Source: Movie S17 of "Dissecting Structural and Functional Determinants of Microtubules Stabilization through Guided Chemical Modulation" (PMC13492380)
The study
The authors stabilize microtubules with paclitaxel, with paclitaxel derivatives or with the non-hydrolysable GTP analogue GMPCPP, and test how the type of stabilization affects motor proteins and the microtubule-associated protein Tau.

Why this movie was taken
It belongs to a cell-free series comparing Tau binding on differently stabilized microtubules. Unlabelled-for-fluorescence, biotinylated porcine brain microtubules, here assembled with GMPCPP, are fixed to a coverslip through anti-biotin antibodies. Purified Tau441 tagged with mCherry (shown in orange) is imaged by TIRF microscopy, so brightness reports Tau near the glass. Each field was filmed for about 4 min with 10 nM Tau, then again for about 4 min after adding 40 nM; this is listed as the 40 nM recording. Single panel, one image every 7 s; the printed clock reads 00:00:07 to 00:03:58. Scale bar 5 µm.

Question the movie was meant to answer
How does Tau signal distribute along these microtubules, and does its amount or pattern change over the recording?

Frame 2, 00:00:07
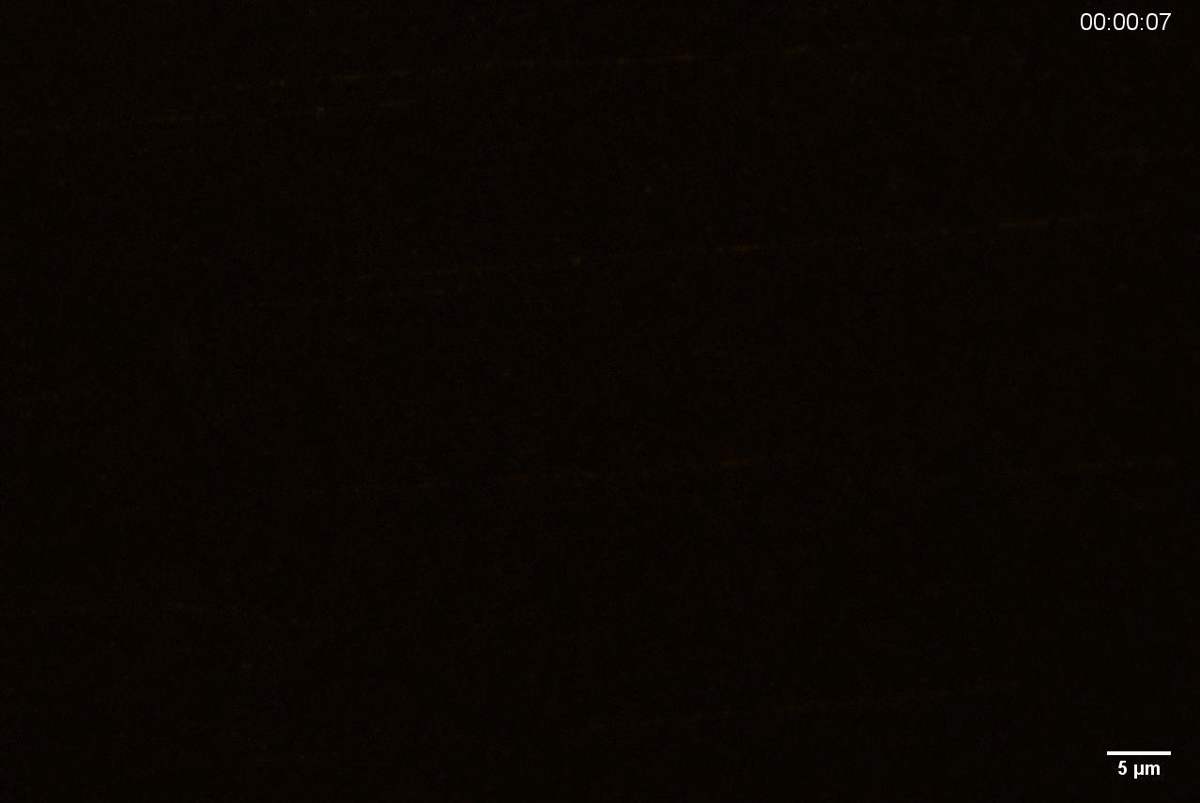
Tau441, the longest human brain isoform, is a largely disordered protein. From other work, its repeat region lies along protofilaments, bridging tubulin subunits, while its charged regions interact with tubulin's acidic C-terminal tails. Individual molecules bind, diffuse and detach within seconds or less, but on compliant lattices they can also cooperate, forming dense, sharply bounded envelopes that compact the tubulin spacing beneath. Paclitaxel expands the lattice reversibly and permits this, whereas GMPCPP lattices are irreversibly expanded and in other studies bound Tau more weakly and largely blocked envelopes [PMC13619133]. This recording is listed as GMPCPP with 40 nM Tau, but the dose is doubtful: at 0 s no filament carries visible Tau, as expected for the first, 10 nM addition rather than a top-up, and a separate recording of this field opens with its filaments already coated. That one-file slip would also make the stabilizer paclitaxel. The microtubules themselves are unlabelled, so only bound Tau reveals them.

At 7 s, Tau already decorates several long, straight, nearly parallel microtubules, probably aligned by flow during attachment, but so sparsely that they barely emerge from background without strong brightening. The decoration is discontinuous, with short brighter stretches and isolated spots. These could be local Tau clusters, overlapping microtubules or chance fluctuations in low occupancy; compression exaggerates patchiness at this signal, so I would not call them envelopes. One frame cannot tell whether binding is still rising or already near its equilibrium.

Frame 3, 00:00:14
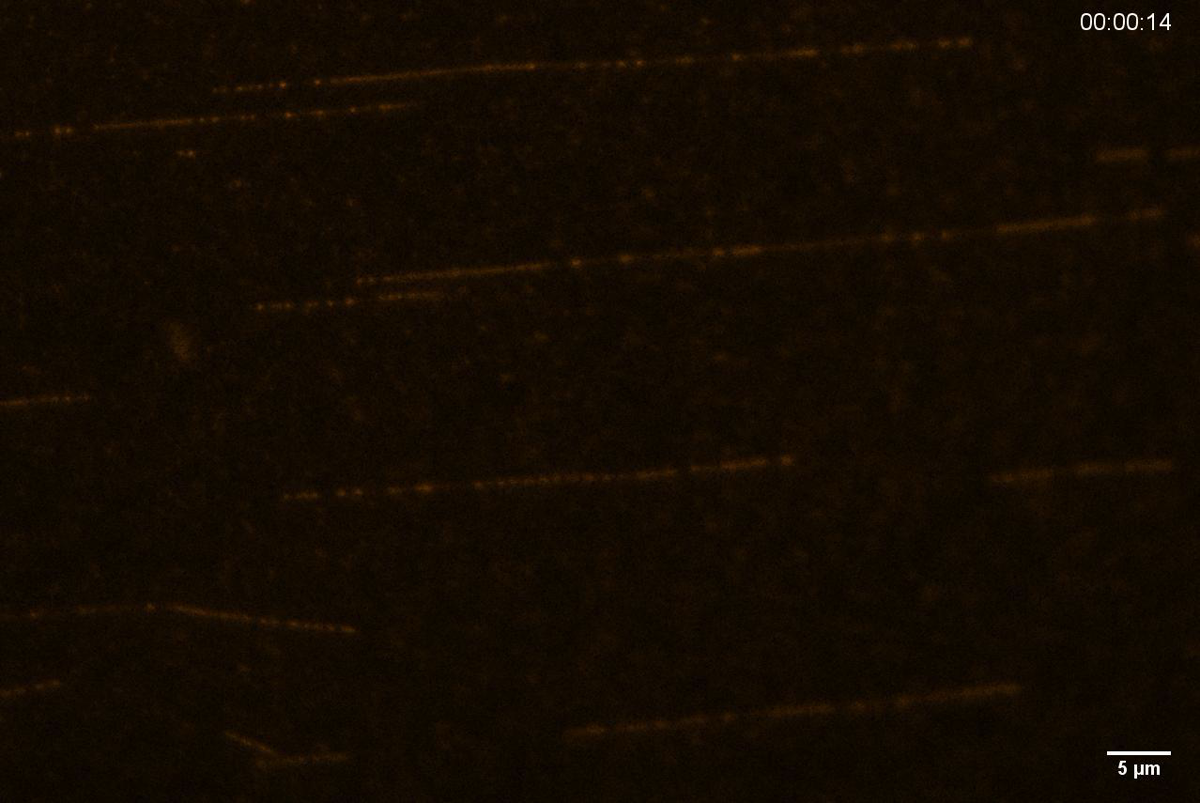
Tau is loading quickly onto the microtubules: within one 7 s interval its signal rises severalfold on every filament, and stretches that were barely detectable become clear. This answers the earlier question, since the first frame did not show equilibrium. The near-simultaneous rise suggests that newly added Tau has just reached the surface and is binding from solution all along the lattice, rather than spreading from ends. Haze and scattered spots on the glass rise too, consistent with more free and nonspecifically adsorbed Tau, although a focus change could contribute.

Occupancy remains uneven, with continuous stretches, puncta and dim gaps. Several bright sites seen at 7 s are bright again at the same positions, which weakens my chance-fluctuation explanation, though only partly because the match is loose on some filaments. Fixed differences are more likely, perhaps lattice defects, overlapping microtubules, stable Tau clusters or variation in distance from the glass. None has yet been seen to expand as a cooperative envelope would.

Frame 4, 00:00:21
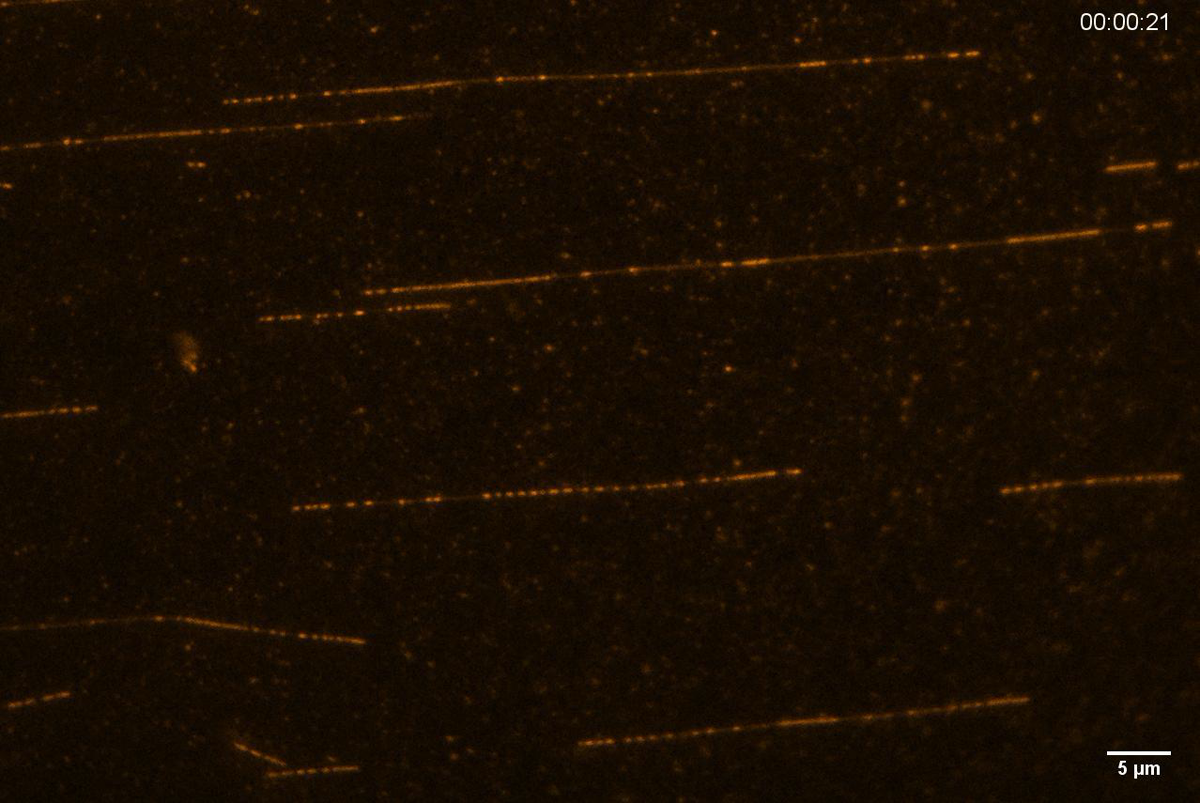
Tau is still accumulating on the lattice. Every microtubule is brighter than 7 s earlier, and several gaps that looked empty at 14 s now carry a faint continuous line, so Tau also binds between the bright stretches, only more sparsely. This fits binding from solution along the whole polymer, with occupancy still climbing toward the level set by the Tau in solution.

The brighter stretches and puncta intensify largely in place along each filament, once a jump of the whole field by just over 1 µm is allowed for. On the long central microtubule, the dense stretch near one end stops at about the same point as before, so there is no evidence of an envelope spreading; lasting differences along the lattice or overlapping filaments remain likelier. Tau spots on the bare glass have also become sharper and more numerous, consistent with nonspecific adsorption. Since everything sharpened together, improving focus probably accounts for part of the gain, and my earlier "severalfold" rise should not be read as binding alone. Fine, regular beading along the tilted filaments may be a pixel-sampling effect rather than periodic Tau clusters.

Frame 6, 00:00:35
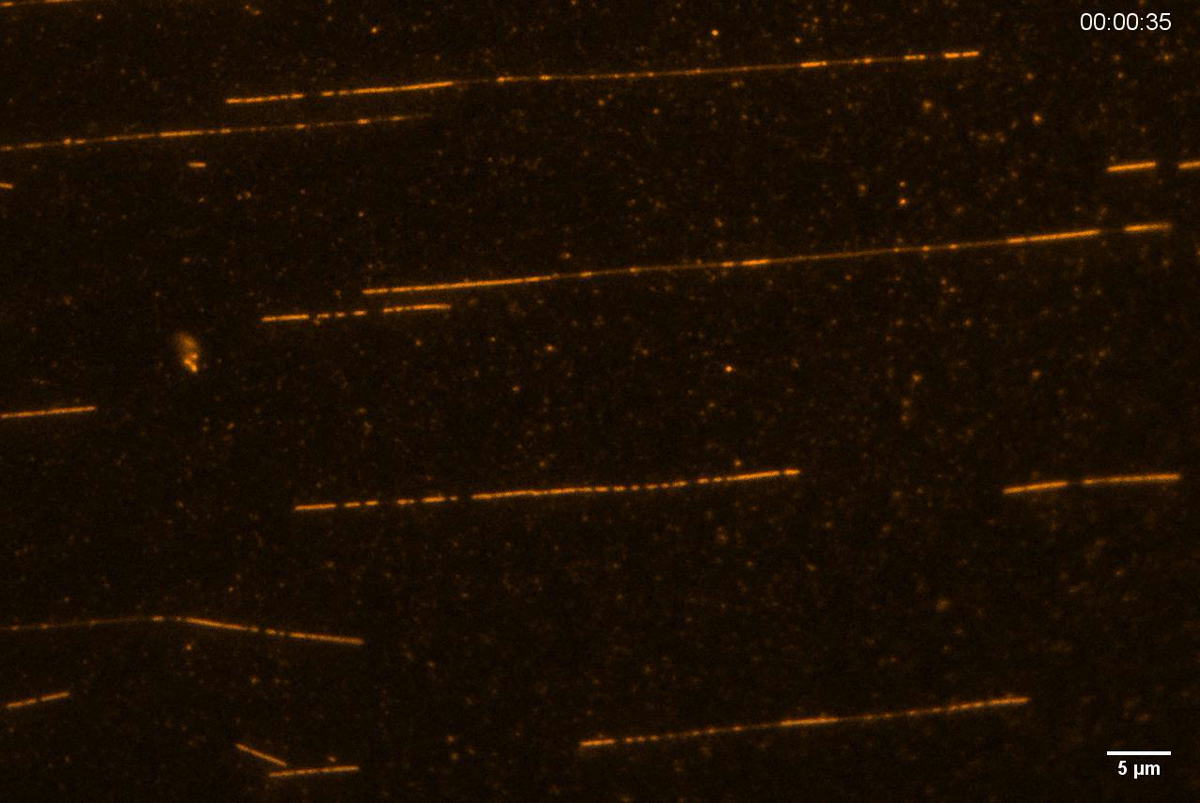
Tau is now joining into dense, sharply edged domains, a pattern that looks cooperative. On the middle microtubule and the short one beside the long central filament, rows of puncta fuse into continuous stretches, while narrow dark gaps persist between them. On the rightmost microtubule gaps stand out because its flanks brighten while the lattice between lags, not because Tau leaves. Spots on the bare glass brighten much less, so focus alone cannot explain this gain.

My earlier view that the bright stretches were mainly fixed features now looks too strong: existing puncta probably acted as nuclei for envelope-like growth. Growth is not uniform, since much of the long central filament stays dimly coated and its dense stretches keep their boundaries.

Several microtubule ends also appear to have drawn inward by a few tenths of a micrometre, from both ends on some filaments; the middle one shortens by about 0.4 µm of 40. Lattice compaction under Tau could cause this and might open gaps, but the shift is near the resolution limit. Such compaction is expected of a reversibly expanded paclitaxel lattice and not of GMPCPP [PMC13619133].

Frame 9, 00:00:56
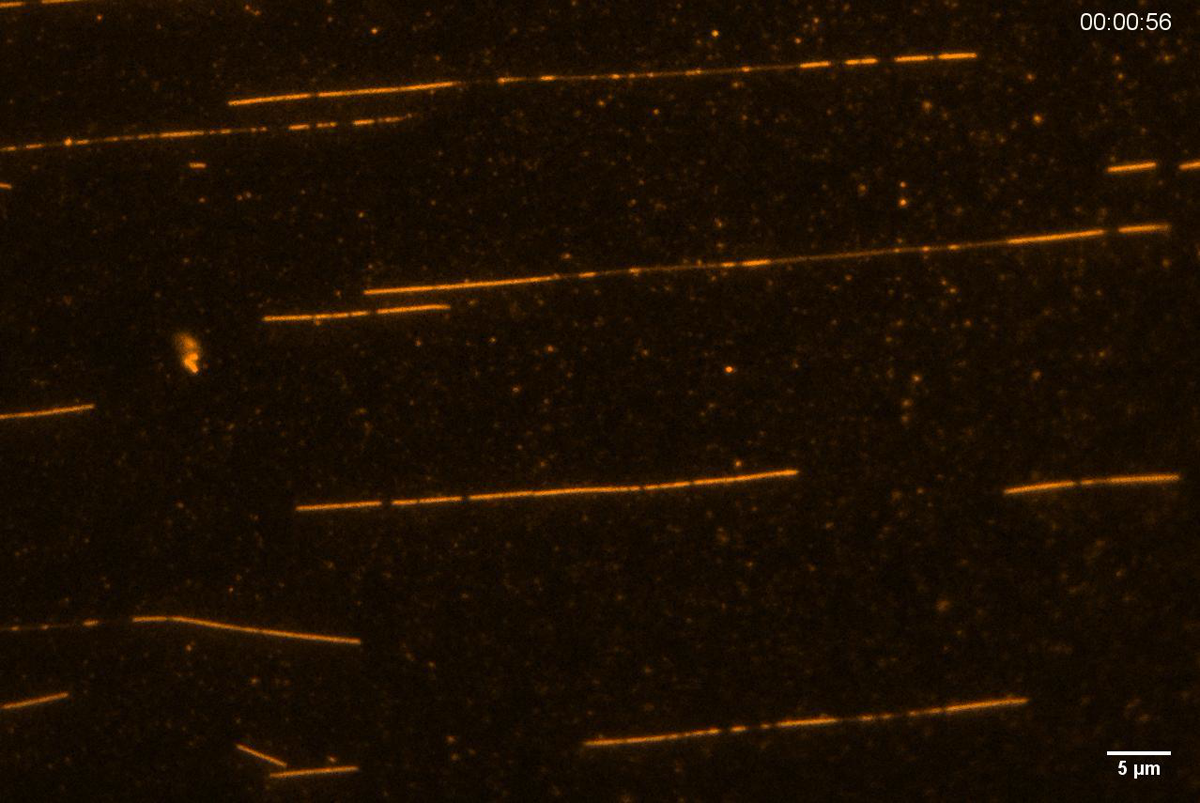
Tau is now spreading cooperatively along the lattice. Separate patches lengthen and fuse: on the middle microtubule rows of short domains become long coated segments with only a few narrow gaps, and the short one beside the long central filament is almost fully coated. Dense Tau now covers roughly two-thirds of the measured lattice, up from under half at 35 s. Spots on the glass hardly change, so neither focus nor a general rise in Tau explains this. Growth from domain edges, plus mergers with new patches, fits Tau joining preferentially beside bound Tau.

Nucleation remains limiting elsewhere: the dim middle of the long central filament lags, though the gap near its far end narrows from both sides.

Opposite ends of several filaments again shift slightly inward, which drift cannot produce, strengthening the case for compaction. The faint tip of the upper-left filament recedes by about 1 µm, probably too far for compaction alone; disassembly or lifting from the glass is possible. Envelope-like assembly of this kind forms readily on paclitaxel lattices but hardly at all on GMPCPP in other work [PMC13619133], so the listed GMPCPP label looks doubtful.

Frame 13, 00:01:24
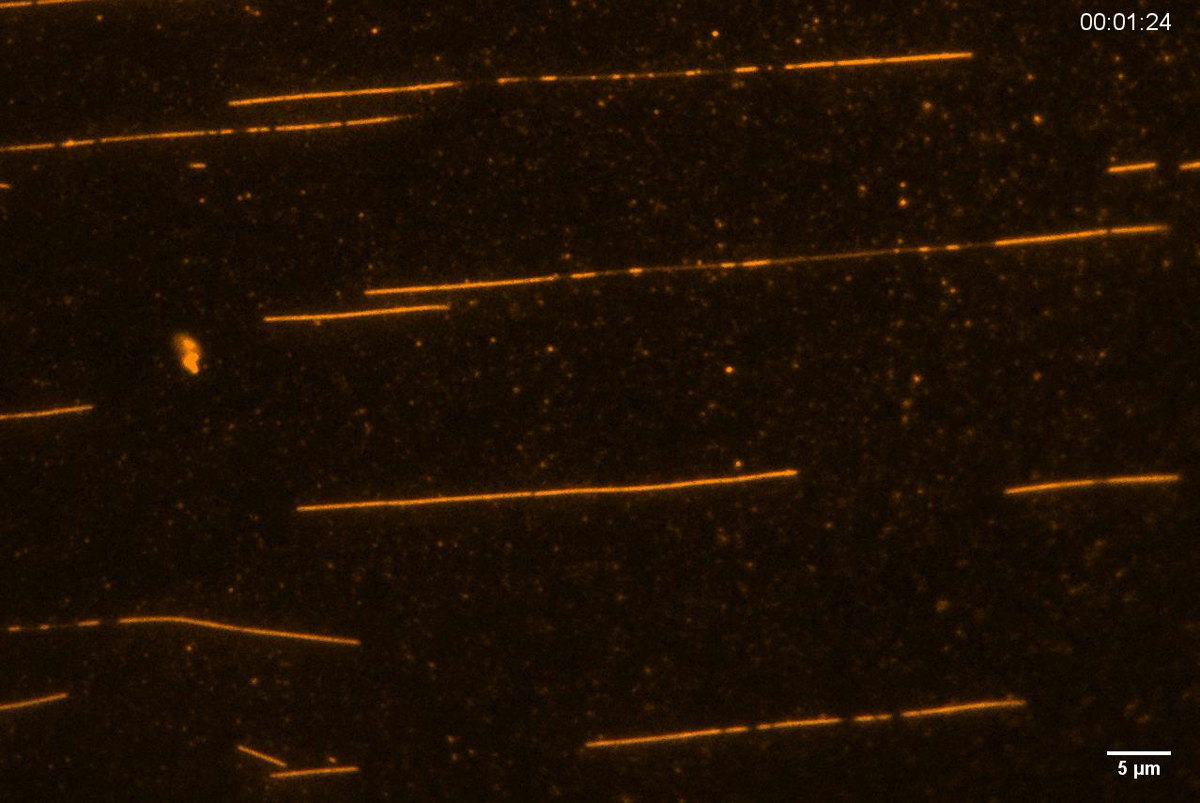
The Tau domains are now closing their last gaps. The short filament beside the long central one is continuous by 1:10, and the middle filament's separate domains have all joined by 1:24, while on the top microtubule separate domains near one end merge. Established stretches brighten little, so most added Tau extends coverage, as expected for cooperative edge growth. Newly compacted lattice may favour the next binding, but crowding or Tau–Tau contacts could act similarly.

One site runs the other way. On the middle filament a narrow notch deepens within a stretch that was evenly coated at 42 s, its signal now about a third below its flanks. Tau loss there, or coated segments pulling apart, would explain it better than a gap that never filled.

Isolated edges give a rough rate: dense stretches on the long central and bent filaments each advance about 1 µm in 28 s, or 35 nm/s. Other edges barely move, including the inner boundary of the central filament's opposite dense stretch, and its midsection stays sparsely decorated. Polarity could impose such asymmetry, as could local lattice differences; unlabelled microtubules cannot separate these.

The lowest long filament draws in by about 0.2 µm at one end as it fills, under 1% of its length, consistent with compaction but close to measurement error.

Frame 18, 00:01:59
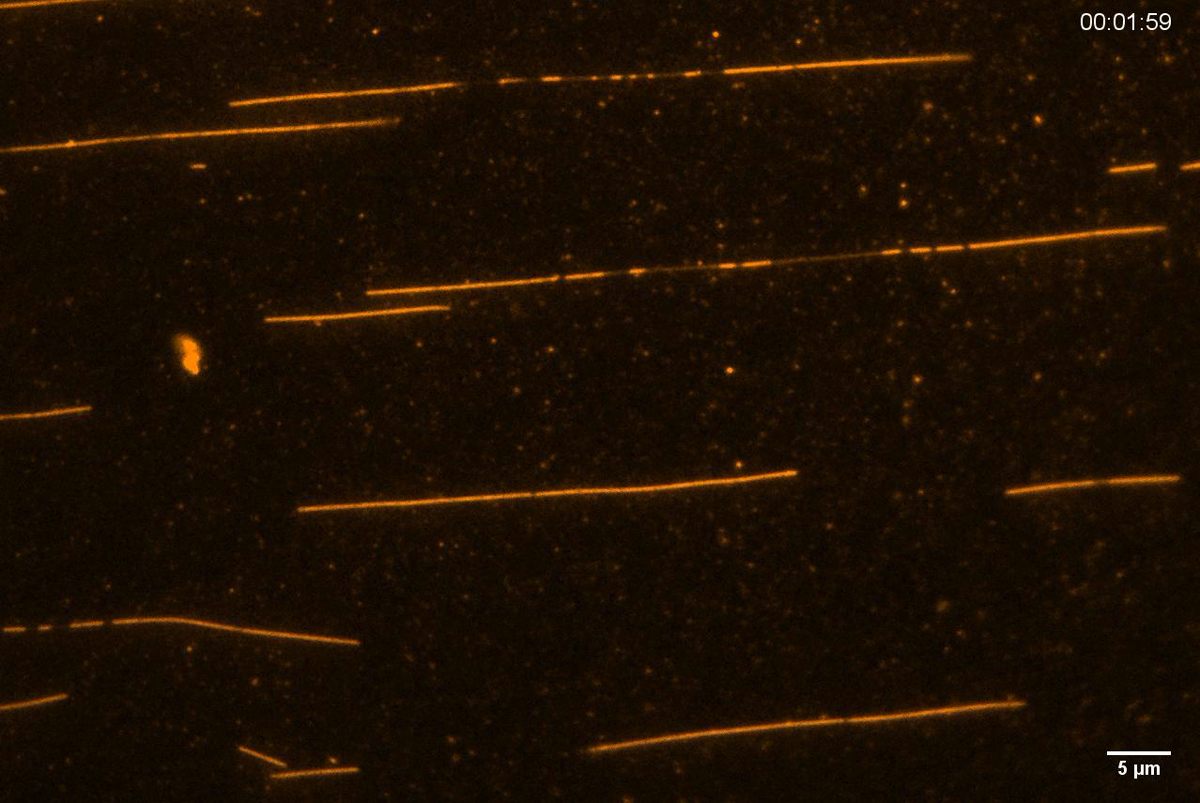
Tau continues to assemble cooperatively, but only where bare lattice remains. The upper-left and lowest long filaments fill almost completely, while the middle filament, already coated at 1:24, barely changes in brightness or length. Dense coverage has therefore reached a plateau there, while less-covered filaments catch up.

On the long central filament, a small Tau cluster at the edge of the sparse midsection, present since the first minute, begins to lengthen toward it at about 30 nm/s. The adjoining large domain advances about 2 µm in 35 s, roughly 60 nm/s, but that includes absorbing a new nucleus that appears just ahead of it, so it overstates edge growth. Most domain edges near that end extend toward the midsection, whereas an edge facing them across it stays put. This fits growth biased by lattice polarity, though one smaller domain extends both ways.

The upper-left filament's tip jumps back by over 1 µm and sideways within one interval, between 1:38 and 1:45, and one end of the lowest filament swings about 0.3 µm sideways in that same interval. Abrupt, simultaneous moves point to released surface anchors, perhaps with a brief flow disturbance, rather than gradual compaction. The middle filament's narrow notch keeps deepening although its ends stay still.

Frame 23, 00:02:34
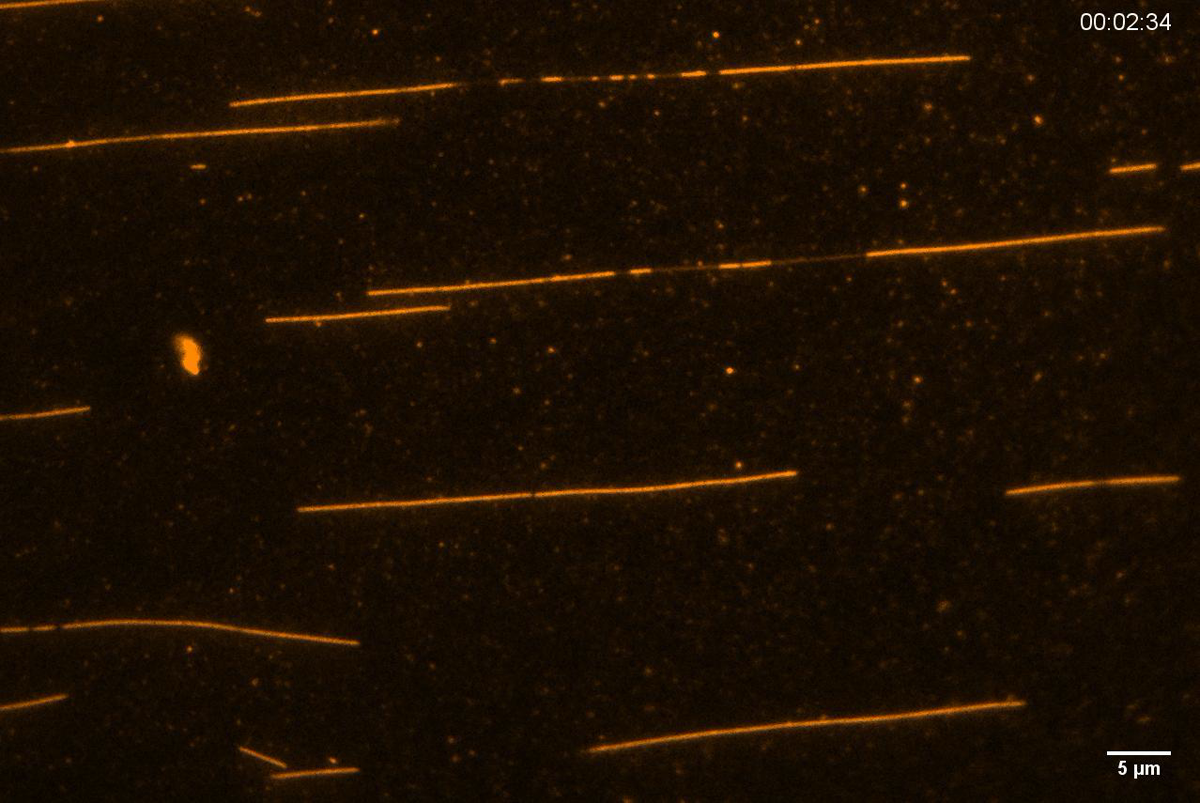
Tau assembly has narrowed to advancing edges and gap closure on the few microtubules that still offer bare lattice, with filaments already coated at a plateau. On the long central filament, the domains near one end fuse one after another into a single continuous stretch by 2:34, while its leading edge advances about 1.3 µm into the sparse midsection, roughly 40 nm/s.

The opposite dense stretch also absorbs a gap and extends about 0.7 µm inward. Growth from both sides weakens my polarity explanation, at least as a strict one-way rule. The isolated paired domain between them barely changes at either edge, so local lattice state or geometry probably also limits advance. The midsection holds only sparse Tau and forms no clear new domain, suggesting that nucleation there is rare.

The bent filament fills most of its gaps, and its kink relaxes into a smooth arc, perhaps through a released anchor or compaction-generated tension. Tips move too little elsewhere to add evidence for compaction.

